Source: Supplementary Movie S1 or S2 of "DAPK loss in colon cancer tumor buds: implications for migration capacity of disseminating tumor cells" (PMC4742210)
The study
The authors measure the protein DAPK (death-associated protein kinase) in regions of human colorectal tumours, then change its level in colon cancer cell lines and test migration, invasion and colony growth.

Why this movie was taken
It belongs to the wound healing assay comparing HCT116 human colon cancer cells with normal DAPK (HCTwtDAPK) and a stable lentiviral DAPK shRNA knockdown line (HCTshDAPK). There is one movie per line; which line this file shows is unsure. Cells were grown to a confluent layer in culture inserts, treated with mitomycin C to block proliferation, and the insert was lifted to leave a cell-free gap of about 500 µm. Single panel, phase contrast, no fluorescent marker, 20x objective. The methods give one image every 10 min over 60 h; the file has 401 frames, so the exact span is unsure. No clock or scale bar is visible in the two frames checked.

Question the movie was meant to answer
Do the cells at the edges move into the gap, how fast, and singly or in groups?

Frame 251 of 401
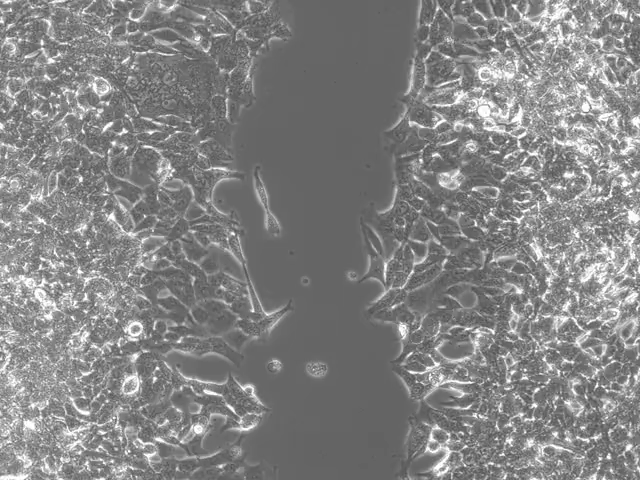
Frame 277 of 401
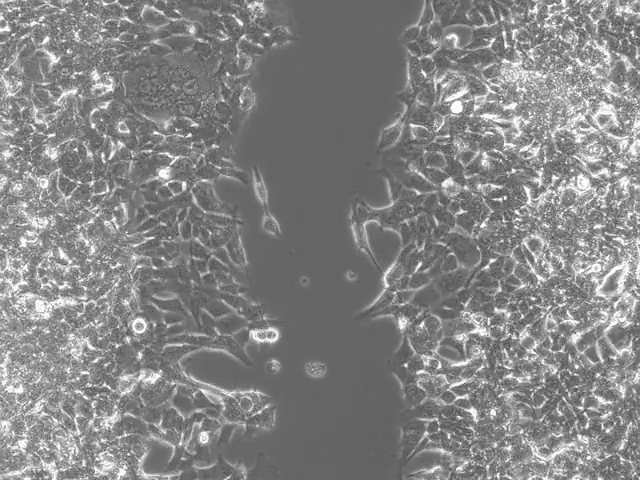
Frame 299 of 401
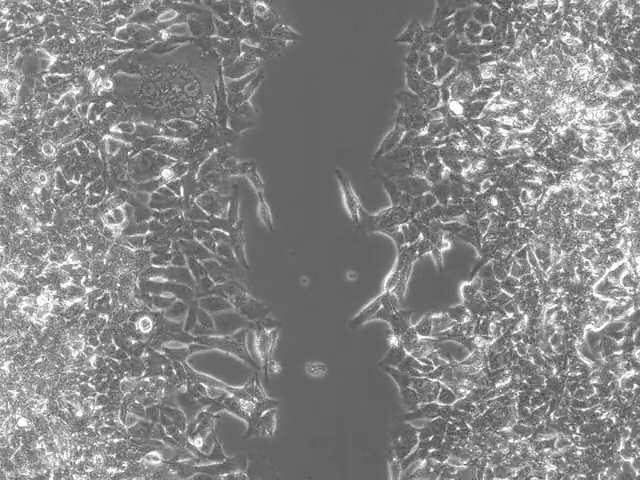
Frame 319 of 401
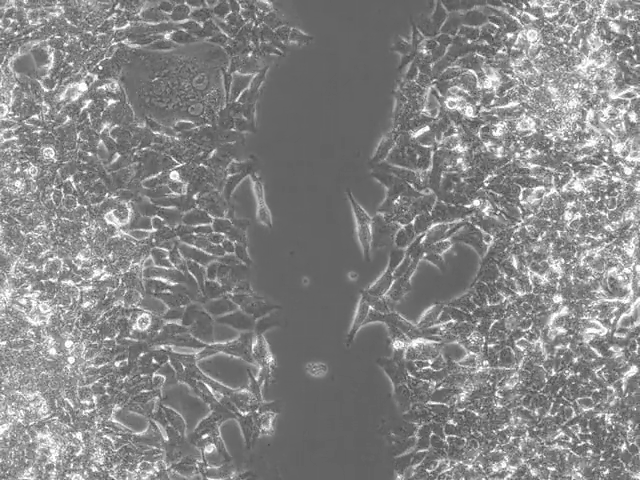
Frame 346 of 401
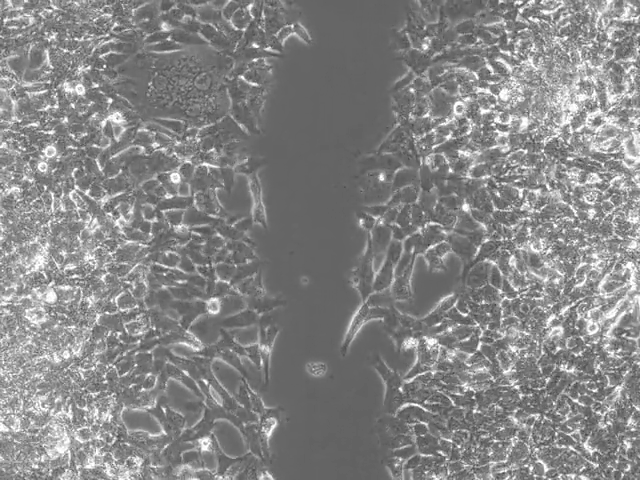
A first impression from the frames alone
A transient opening appears deep in the crowded sheet, far from any leader, while the front tears. Seen: a bright-rimmed, smooth, polygonal opening is clear by frame 275, is about 45 µm across at 286, lengthens to roughly 70-80 µm by 298-299, and is no longer distinct by 309. Over the same interval the large tear behind the front opens (286-298). My notes did not mention it and tied openings to pulling by leaders. Inference: the crowded layer may be under tension over hundreds of µm, so it can fail at distant sites at nearly the same time, and the deep site may reseal as the front tear relaxes the load. Alternatives are cell loss at that spot, a fluid blister, or a chance coincidence. It is one event near the edge of the field.

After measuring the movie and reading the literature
Brief hole deep in a migrating cancer-cell sheet
In one film, a hole one to two cells wide opened about 300 µm behind the edge of a colon cancer cell sheet and neighbouring cells slowly refilled it, but it opened before the large tear near the edge, which began where a cell rounded up, so a link between the two is not shown.

What cannot be tested comes first: force, membrane continuity and cause. The film gives one well-inspected deep event, and opening times were not correlated formally with front tears.

The opening is real. In the crowded right-hand sheet, about 300 µm behind the margin, a bright edge appears at frame 267-268, a flat floor at 270-272, and by 284-288 a polygonal hole 45-50 µm long. Its floor looks like the bare gap. It does not lengthen to 70-80 µm; from 286 thin, striated cell material spreads into it, and a filled pit remains visible until about 320-332.

The proposed link to the tear near the front is not supported. The deep hole is open by 272. The tear starts only at 279-282, when a cell behind the leader rounds up and leaves a crescent of bare floor, and is largest at about 306. The other front opening inspected, at frame 198, also began beside a rounding cell. While the tear grew, tissue at its border moved 3.9 px away from the gap, but the tissue further back, next to the deep hole, moved by under half a pixel. The deep hole was filled by spreading cells, not visibly squeezed shut.

One mechanical hint survives weakly. As the hole first opened (262-272), tissue in front of it and below moved 2-4 px towards the gap, near the largest such shift in 150 frames. Yet the strip nearer the front did not move forward, and while the hole grew (272-286) the tissue flanking its far side moved forward more than the tissue in front. Stretch is therefore unproven.

Closed openings are ordinary here. A strict detector finds 59 tracks in this film and 107 in the knockdown film, mostly within 60 px of the gap; one of the 59 and none of the 107 lie deeper than 180 px. That count is not adjusted for area and is incomplete: a second rimmed outline 197-229 px deep in the left sheet, visible at frame 309, was tracked only by the looser detector and not inspected closely. Depth is uncommon, not unique.

Holes in the bulk of cell sheets are published. The paper does not discuss this one, but Fig 2D displays it: the panel labelled HCTshDAPK 24 h matches this film near frame 284, although this film also supplies the HCTwtDAPK 0 h panel. The HCTwtDAPK 48 h panel resembles the other film near 24 h. Two swapped panels would explain this; the match is by eye.

Verdict: a real, partly misdescribed event of a known kind.

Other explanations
1. First reader's idea, sheet tension failing at distant sites together with resealing as the tear relaxes load (about 7%). For: forward surge at 262-272; partial overlap in time; the tear's right border at x 470 moved 3.9 px away from the gap in 286-306, so there was retraction next to the tear. Against: the deep hole came first; in 262-272 the strip at x 440-470 did not move forward (+2.5, +0.1 px); retraction did not reach x 500-585 (-0.4 to +0.3 px); infill was by spreading cells.
2. Stretch by a forward surge of a block of tissue, without a link to the tear (about 13%). For and against: as listed in best_explanation.
3. Thin intact cell or blister (about 5%). Against: angular rim, gap-like floor, cells spreading into it. A very thin cell cannot be excluded without a membrane marker.
4. Cell loss or rounding at the spot as the primary cause (about 10%). For: front openings start so (2 of 2 inspected); bright round cells lie about 10-25 px away at 264-275. Against: none seen inside the opening as it formed.
Chance overlap is compatible with all but rival 1: closed openings are common (59 and 107 tracks of at least 3 samples), most within 60 px of the gap, but chance was not tested formally.

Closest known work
Nearest opened: PMC11525174 (passages): MDCK monolayers fail under stretch or raised contractility; most cracks start at free edges, some in the bulk, and with calyculin holes appear and merge. Same: holes away from an edge. Differs: suspended, stretched or drug-treated sheets that rupture fully. 
PMC10008632 (opened, passages): dense smooth muscle sheets spontaneously open holes under contractility, in phase contrast. Differs: holes lead to retraction into clusters. 
PMC13469578 (opened, passages): model, citing MDCK experiments, of spontaneous holes that close or persist. Differs: holes on soft or low-friction substrate, no wound; in its high-friction regime holes do not nucleate. 
PMC6110746 (abstract only): raised stress in followers behind future leaders; no holes in the abstract. 
What is left as new: only the setting, one transient hole about 300 µm behind a wound margin in mitomycin-treated HCT116 that refilled. No paper on this was found in the searches run.

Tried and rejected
A low-variance segmentation without a rim test counted flat cells as openings, especially in the other movie. It was replaced by a rim-and-floor detector checked on the deep hole and the frame 199-229 front hole; that detector misses frames of visible holes (front hole scored 0.25-0.5 at 199 and 205) and missed the outline at left. One run returned nothing. Block matching without jitter correction was redone with correction; a synthetic 1 px shift was recovered as 0.998 px. Recoil was found next to the tear (x 470) but not at x 500-585. Figure-to-frame matching by computation was impossible because the figure file is not in the sandbox. Not run: correlation of all opening times with front tears, and surge tests at other openings.

